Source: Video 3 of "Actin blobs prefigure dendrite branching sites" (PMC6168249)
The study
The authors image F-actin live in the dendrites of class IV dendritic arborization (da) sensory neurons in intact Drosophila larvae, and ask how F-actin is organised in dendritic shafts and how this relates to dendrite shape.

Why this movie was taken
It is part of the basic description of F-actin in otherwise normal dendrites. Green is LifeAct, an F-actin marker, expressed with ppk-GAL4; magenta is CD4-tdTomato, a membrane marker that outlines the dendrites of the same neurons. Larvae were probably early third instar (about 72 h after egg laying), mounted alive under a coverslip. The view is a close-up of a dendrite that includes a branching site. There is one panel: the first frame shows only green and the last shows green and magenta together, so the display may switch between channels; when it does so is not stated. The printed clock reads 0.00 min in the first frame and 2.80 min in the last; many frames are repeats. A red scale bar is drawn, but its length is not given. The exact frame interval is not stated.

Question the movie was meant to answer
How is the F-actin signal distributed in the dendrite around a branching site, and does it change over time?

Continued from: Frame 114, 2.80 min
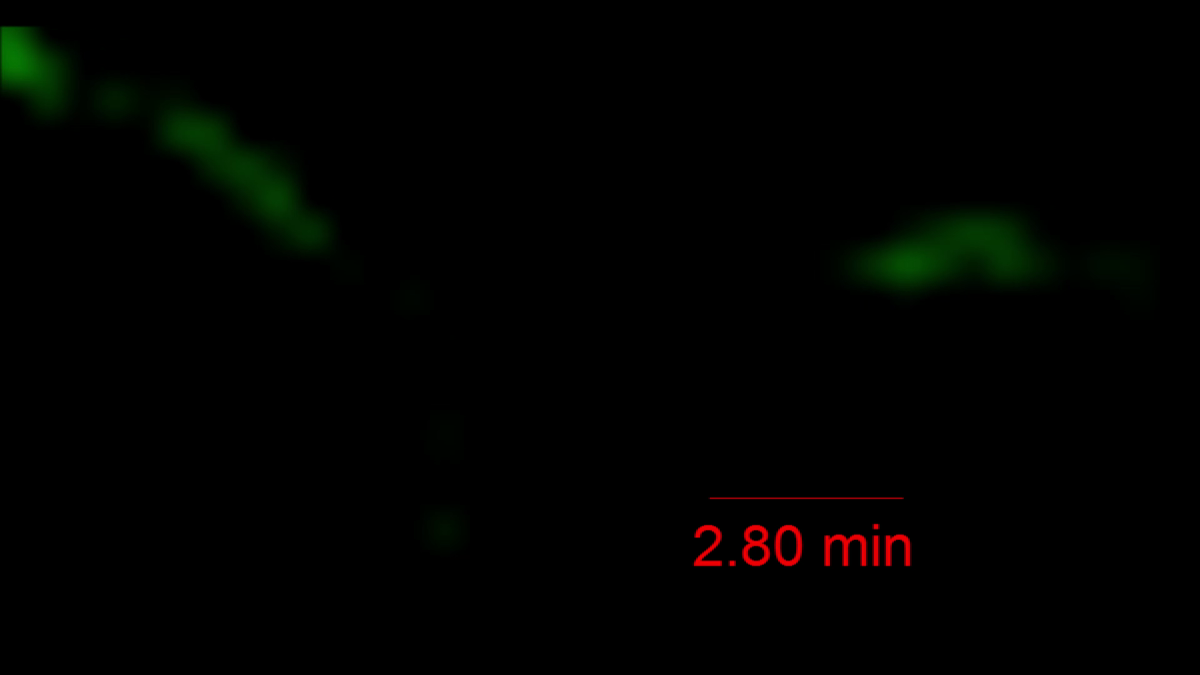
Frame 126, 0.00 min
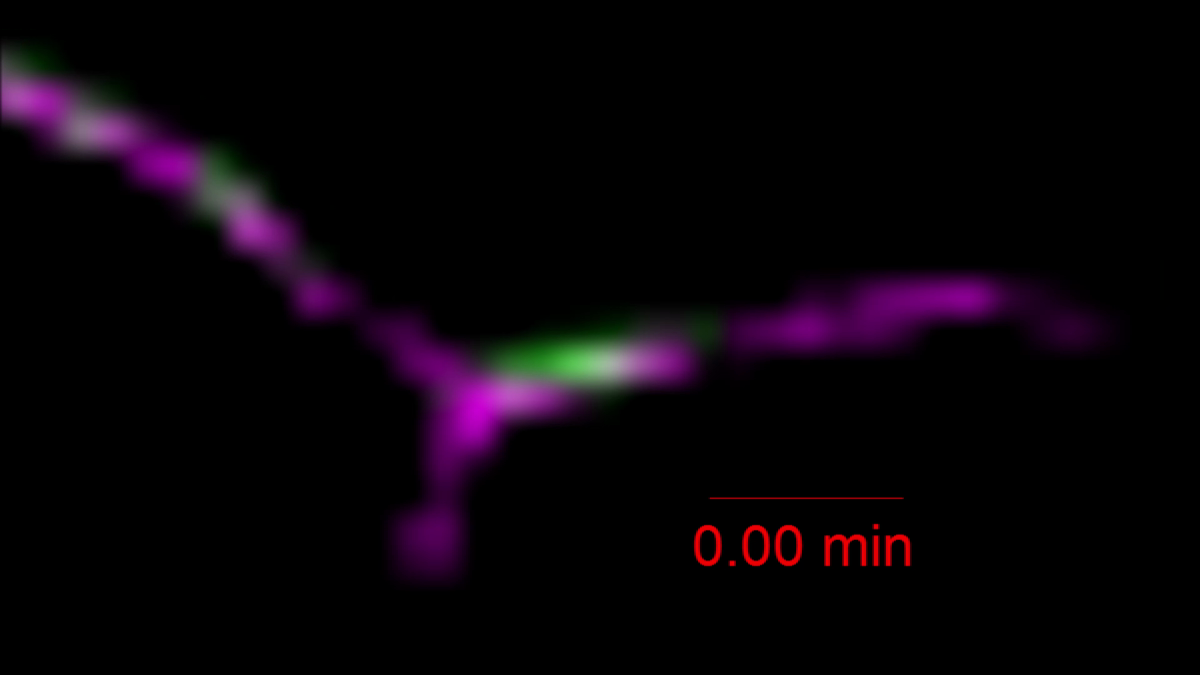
The clock has returned to 0.00 min, so this is the starting state again, now with the membrane shown; nothing new happened after 2.80 min. The dendrite forms a three-way branch point, with a side branch already in place. The CD4-tdTomato outline runs from arm to arm across the segment with little LifeAct, so the gap was membrane-bounded shaft poor in F-actin. F-actin was strongest just beyond the junction in one arm, while the membrane signal peaks at the junction itself. Dendrite thickness therefore cannot explain the actin pattern, although the slight sideways offset between markers could reflect movement between channel exposures.

The faint side specks at 2.80 min lie along this existing branch, so actin entering or assembling within it is likelier than the new outgrowth I had allowed. The main accumulation later lay in the opposite arm, which suggests that actin crossed the junction, but assembly ahead and loss behind remains possible.

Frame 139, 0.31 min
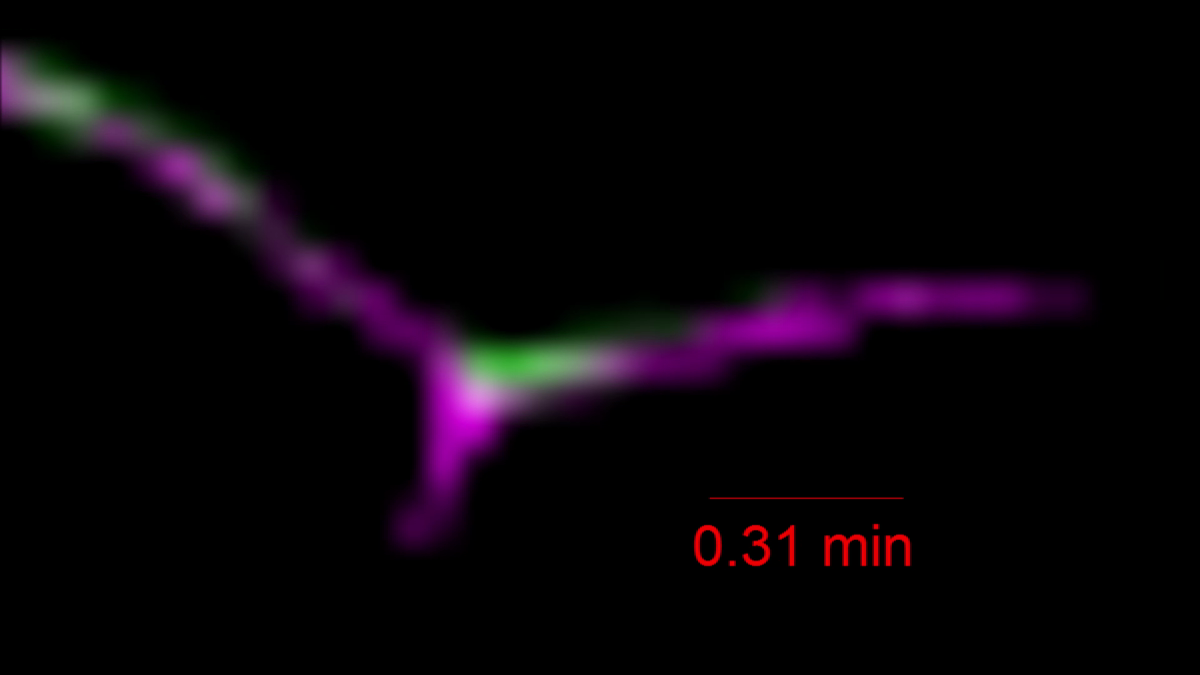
The dendrite shifts its strongest F-actin from within one arm to the edge of the junction, while the junction itself barely moves. This is the 0.31 min state again, now with the membrane shown, so it confirms that the first LifeAct shift was a redistribution inside the dendrite. The wedge does adjoin the point where the branches meet, but it extends into the main arm, and the side branch still shows almost no LifeAct.

Faint F-actin specks across the gap lie along a membrane outline that was already there, so actin assembled or moved within existing shaft. Local assembly ahead and loss behind, or movement along the arm, remain equally possible.

CD4-tdTomato also becomes redistributed along the shafts, so focus or slight movement may contribute to the weaker LifeAct patches. The side branch looks a little shorter and its dim tip has shifted, but that is too small and faint to call retraction.

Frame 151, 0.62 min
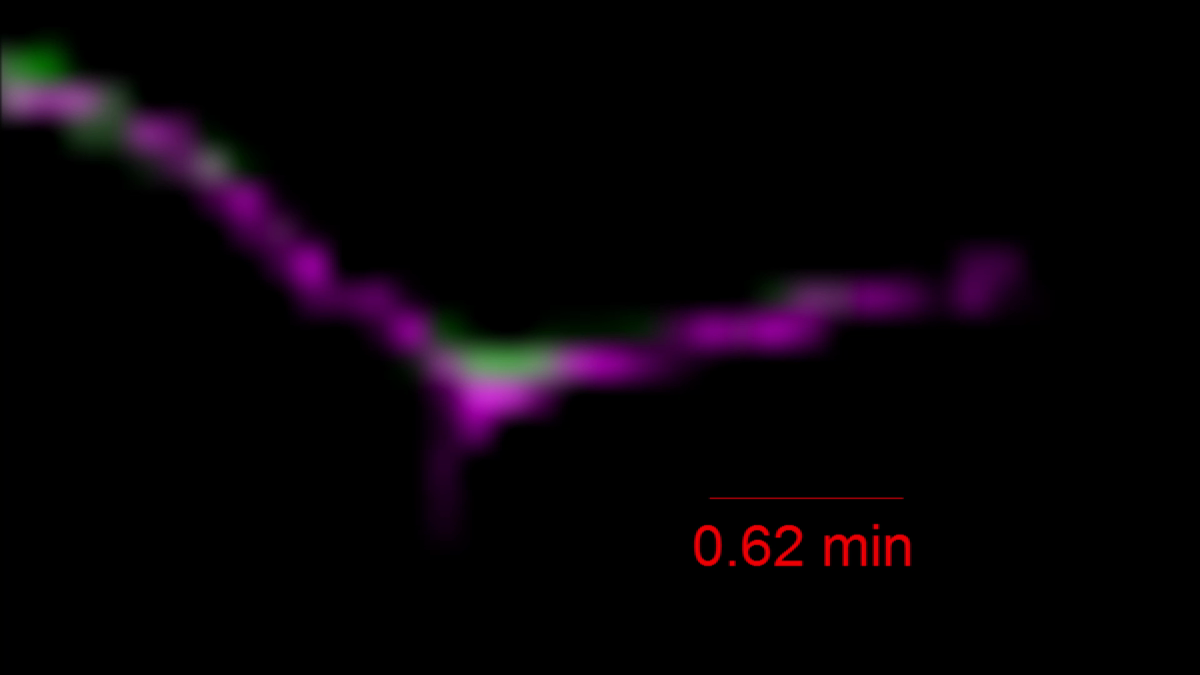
The dendrite draws its main F-actin pool onto the junction while the neighbouring arm loses some. LifeAct falls by about two thirds along the start of that arm while CD4-tdTomato falls only about a tenth, so lost focus or a thinner shaft cannot easily explain the actin loss. The pool also sends a faint lobe into the opposite arm, along membrane already there, so F-actin is beginning to span the junction between the two main arms. That fits a pool moving through the branch point, or assembling ahead and disassembling behind.

The accumulation hugs the side of the junction away from the side branch, though a between-channel offset could exaggerate this. The side branch itself shows no clear LifeAct, so the three-pointed outline I described at 0.62 min did not show actin extending along all three branches.

The side branch's membrane dims sharply but still reaches about as far, so a focus change is likelier than retraction. In the opposite arm, F-actin specks near the gap fade while the shaft stays continuous.

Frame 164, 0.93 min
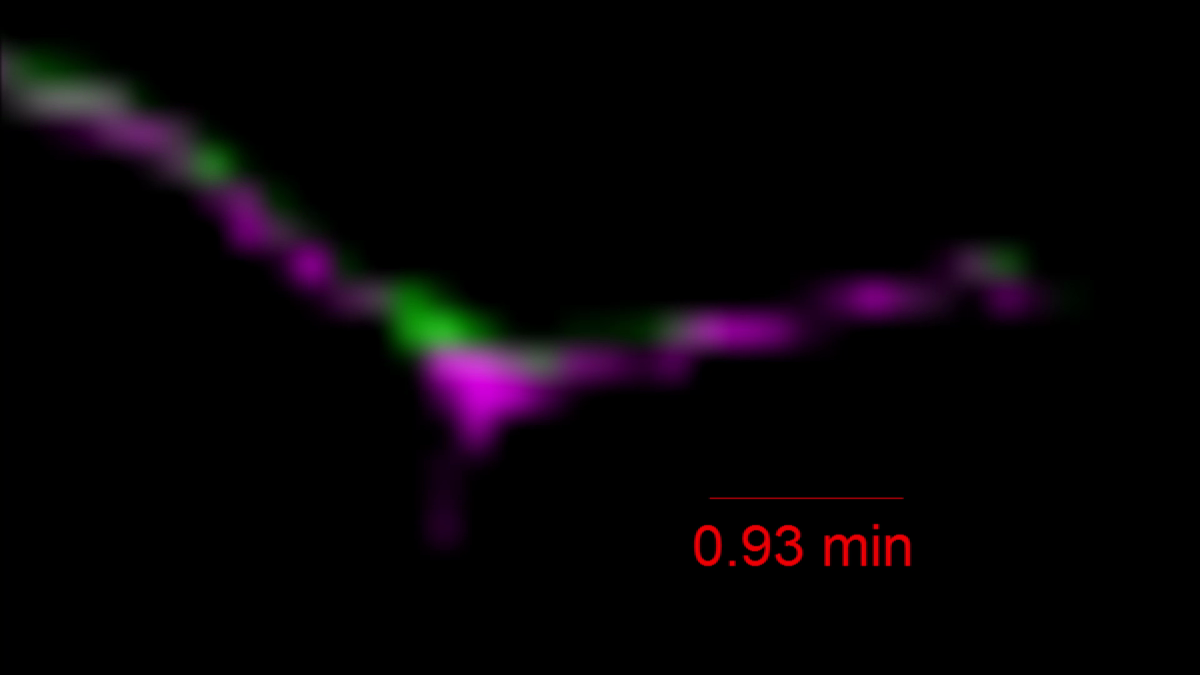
The dendrite has passed most of its main F-actin pool from the junction into the start of the opposite arm, leaving a weak LifeAct remnant on the original side. The CD4-tdTomato junction stays in place, so the shift is relative to the branch point. In three steps the peak has gone from one arm, to the junction, to the other arm. That favours actin travelling through the branch point, although assembly ahead and loss behind would look the same. In other recordings of these neurons, F-actin blobs move in both directions within dendrites (PMC12516318), so such travel would not be unusual.

Where F-actin is now strongest, the membrane signal is weak, while the junction membrane has brightened as LifeAct left it, so shaft thickness cannot explain the pattern. LifeAct along the arms lies to one side of the membrane, the same side as at every earlier time, so a fixed misalignment between channels is likelier than movement between exposures.

The side branch persists without clear LifeAct, so my earlier use of the single curved actin path at 0.93 min as evidence against a branch point was wrong: the actin simply bypassed that branch.

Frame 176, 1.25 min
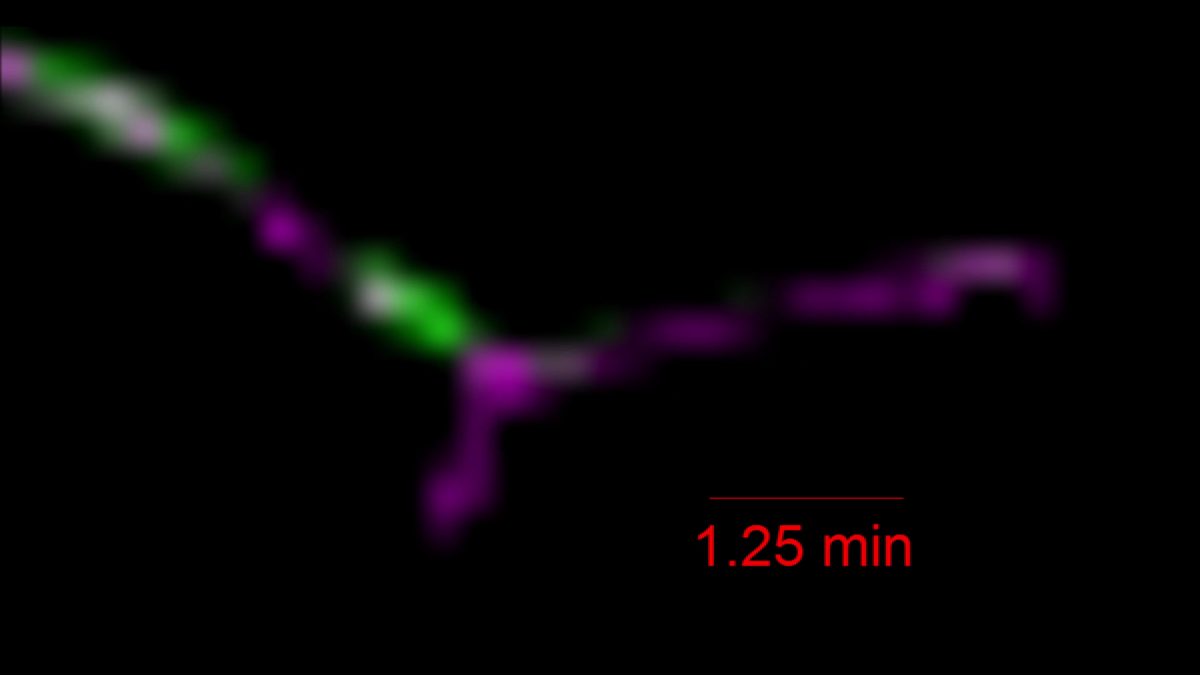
The dendrite shifts its main F-actin pool farther into the opposite arm, while the junction keeps only weak LifeAct and the side branch almost none. Both ends of the pool advance by about a quarter of the scale bar and its length hardly changes, while the junction barely moves. This agrees with the peak shift I described at 1.25 min and fits a compact pool travelling along the shaft, although assembly ahead balanced by loss behind would look the same.

The weak lobe in the original arm persists across the junction, so F-actin now flanks the branch point rather than filling it. Where the bridge was lost, CD4-tdTomato still marks the shaft, so the gap is again membrane-bounded and actin-poor. Farther out along that arm LifeAct strengthens, but membrane signal rises at places there too, so focus or thickness may contribute.

The side branch's membrane is brighter and visibly joined to the junction, yet reaches about as far as before. This supports a focus change, rather than retraction and regrowth, as the cause of its earlier dimming.

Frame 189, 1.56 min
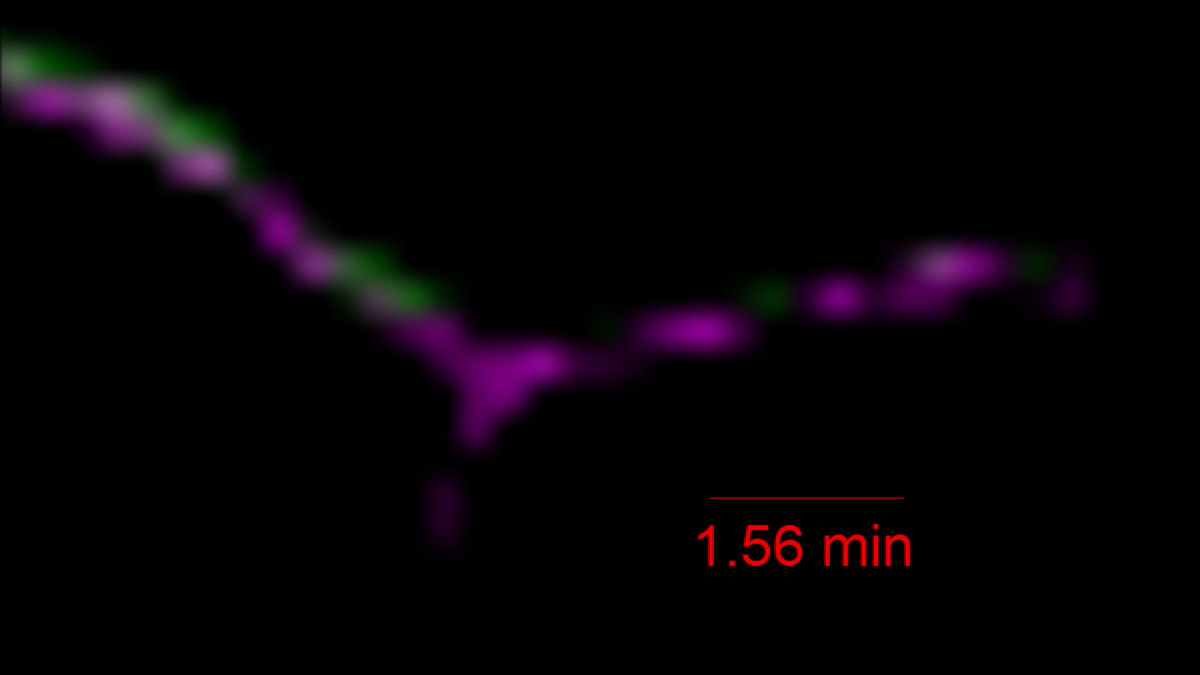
The dendrite loses about half of the F-actin in its main pool as the pool again moves away from the junction. Both ends of the LifeAct patch advance along the arm, the outer end into the former gap, while CD4-tdTomato along this stretch keeps its level and fills the vacated shaft, so thinning or lost focus there cannot easily explain the loss. Filaments have probably disassembled or unbundled while the remainder shifted onward. The remnant in the original arm has become nearly undetectable.

In the former gap, faint LifeAct again overlaps a continuous membrane outline, so the bridge re-forms within existing shaft. Weak F-actin patches along the original arm fall between bright membrane spots, so shaft thickness alone does not set their positions.

The side branch's membrane fades midway, but its dim tip stays in place, again favouring focus change over retraction. The faint LifeAct speck I tentatively assigned to a side branch at 1.56 min lies on the branch's base, so a trace of actin was probably there, although it is close to the limit of detection.

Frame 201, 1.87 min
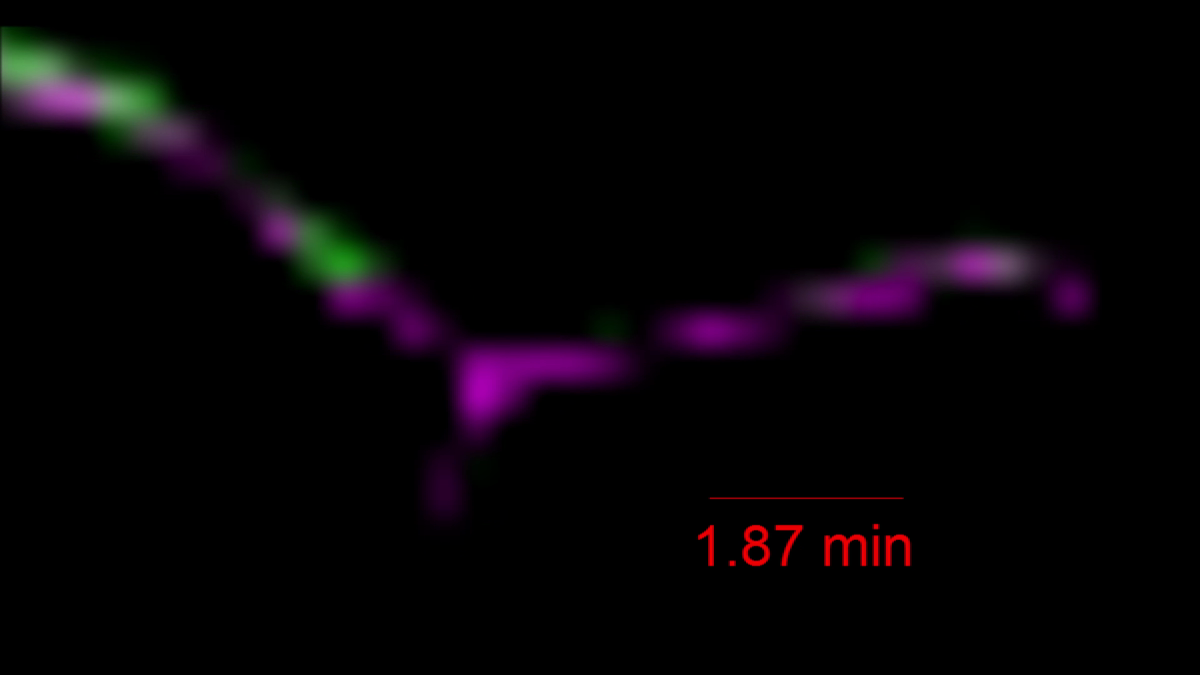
The dendrite gathers its main F-actin pool into a shorter, brighter patch farther from the junction. Both ends of the LifeAct patch shift outward along the arm, while the junction and a membrane spot just beyond the pool hold their places, so whole-dendrite drift cannot explain the move. The low-actin gap ahead of the pool has moved outward too, as if the pattern were being displaced along the arm. New assembly or bundling probably helps, because the patch brightens as well as moving.

The junction is the brightest membrane site in view yet has almost no LifeAct, confirming that the branch point is not lastingly actin-rich.

Farther out, F-actin strengthens distally and fades nearer the pool, but CD4-tdTomato follows a similar pattern, so focus or thickness may contribute.

The faint trail I saw at 1.87 min overlaps the base of the existing side branch, but its outer speck lies beside the branch rather than on it. A little actin probably entered or assembled at the base; the outer speck is too weak and too far off line to place. The branch's dim tip sits slightly closer to the junction, too little to call retraction.

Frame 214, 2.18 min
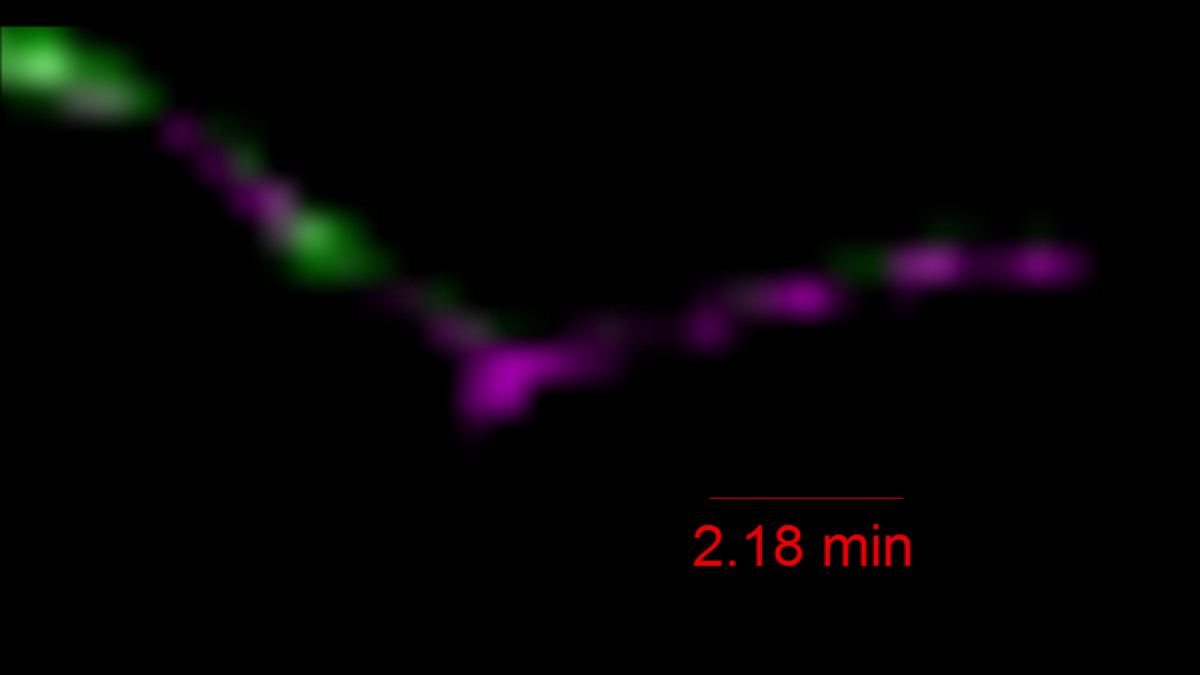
The dendrite concentrates F-actin at the outermost visible part of the opposite arm and regains a little beside the junction. LifeAct peaks higher at that arm's far end, but the band loses its near end, and its summed signal falls by about a third. The band has therefore shifted or narrowed rather than gained actin overall, and some may have left the view. CD4-tdTomato also dims there, so a focus change could add to the loss.

The main pool's peak moves outward again by a small step, about a sixth of the scale bar. Its inner edge recedes slightly while its outer edge nearly holds, so it tightens rather than spreads. The junction and the shaft's outline barely move, so the pool still shifts relative to the branch point. However, the membrane spot just beyond it moves the same way, and membrane spots in the original arm lie nearer the junction along with LifeAct, so local shaft movement or focus could contribute, and the 2.18 min case for movement along the shaft remains modest.

The F-actin I placed at the bend lies along the edge of the opposite arm as it enters the junction. Membrane is weak there, favouring local assembly, while the junction core stays actin-poor.

The side branch has lost its detectable outline beyond a stub. Retraction is possible, but earlier dimming with recovery makes a focus change likelier.

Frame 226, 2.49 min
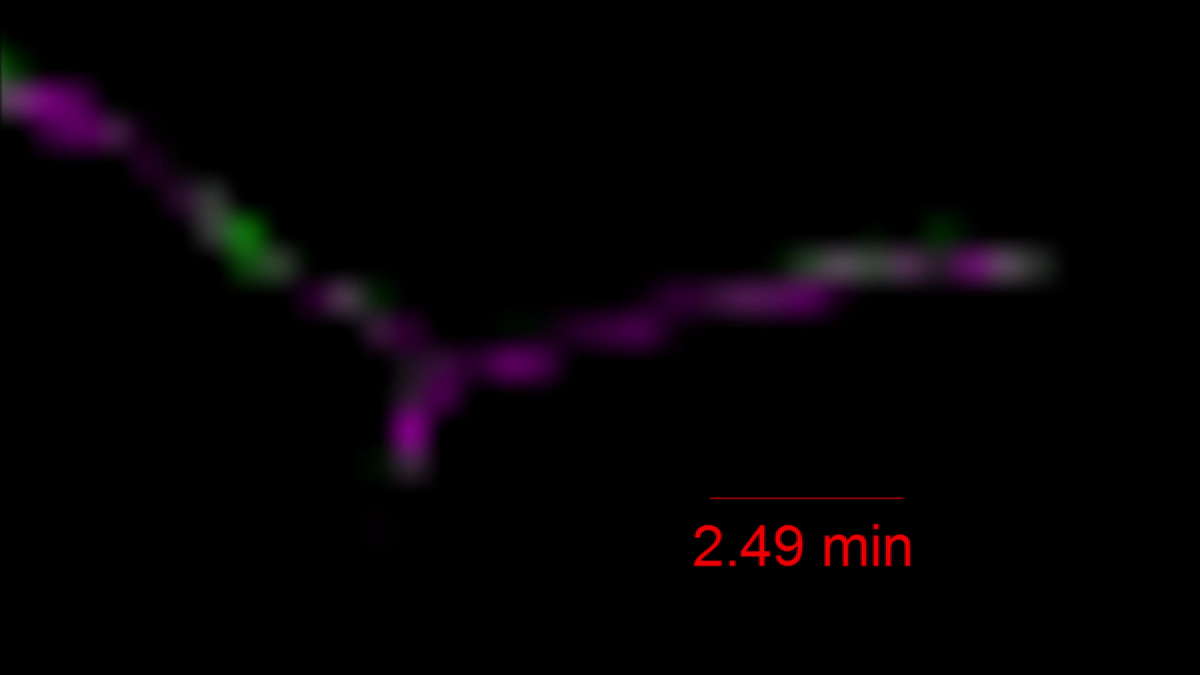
The dendrite moves bodily while F-actin becomes clear in its side branch. The CD4-tdTomato junction and the opposite arm shift sideways together by about a third of the scale bar, and the original arm's outer end shifts the same way along its length. My 2.49 min idea that only one side moved was therefore too narrow; the larva probably moved slightly.

The main F-actin pool stays about the same distance from the junction, so it did not travel along the shaft. It dims and shortens, which may be disassembly, but a focus change could contribute. The loss at the arm's far end is uncertain too, because that actin may have left the view.

The side branch's membrane reappears, making retraction at 2.18 min unlikely. LifeAct now overlaps it along its base and at its visible end. The branch was bright in membrane but empty of LifeAct at 0.00 and 1.25 min, so focus alone does not explain the gain, and actin probably assembled in or entered existing branch, as I suspected. LifeAct also strengthens far out in the original arm, overlapping membrane. The two markers match more closely than before, probably because the movement changed their alignment, so finer differences between them at this moment are unreliable.

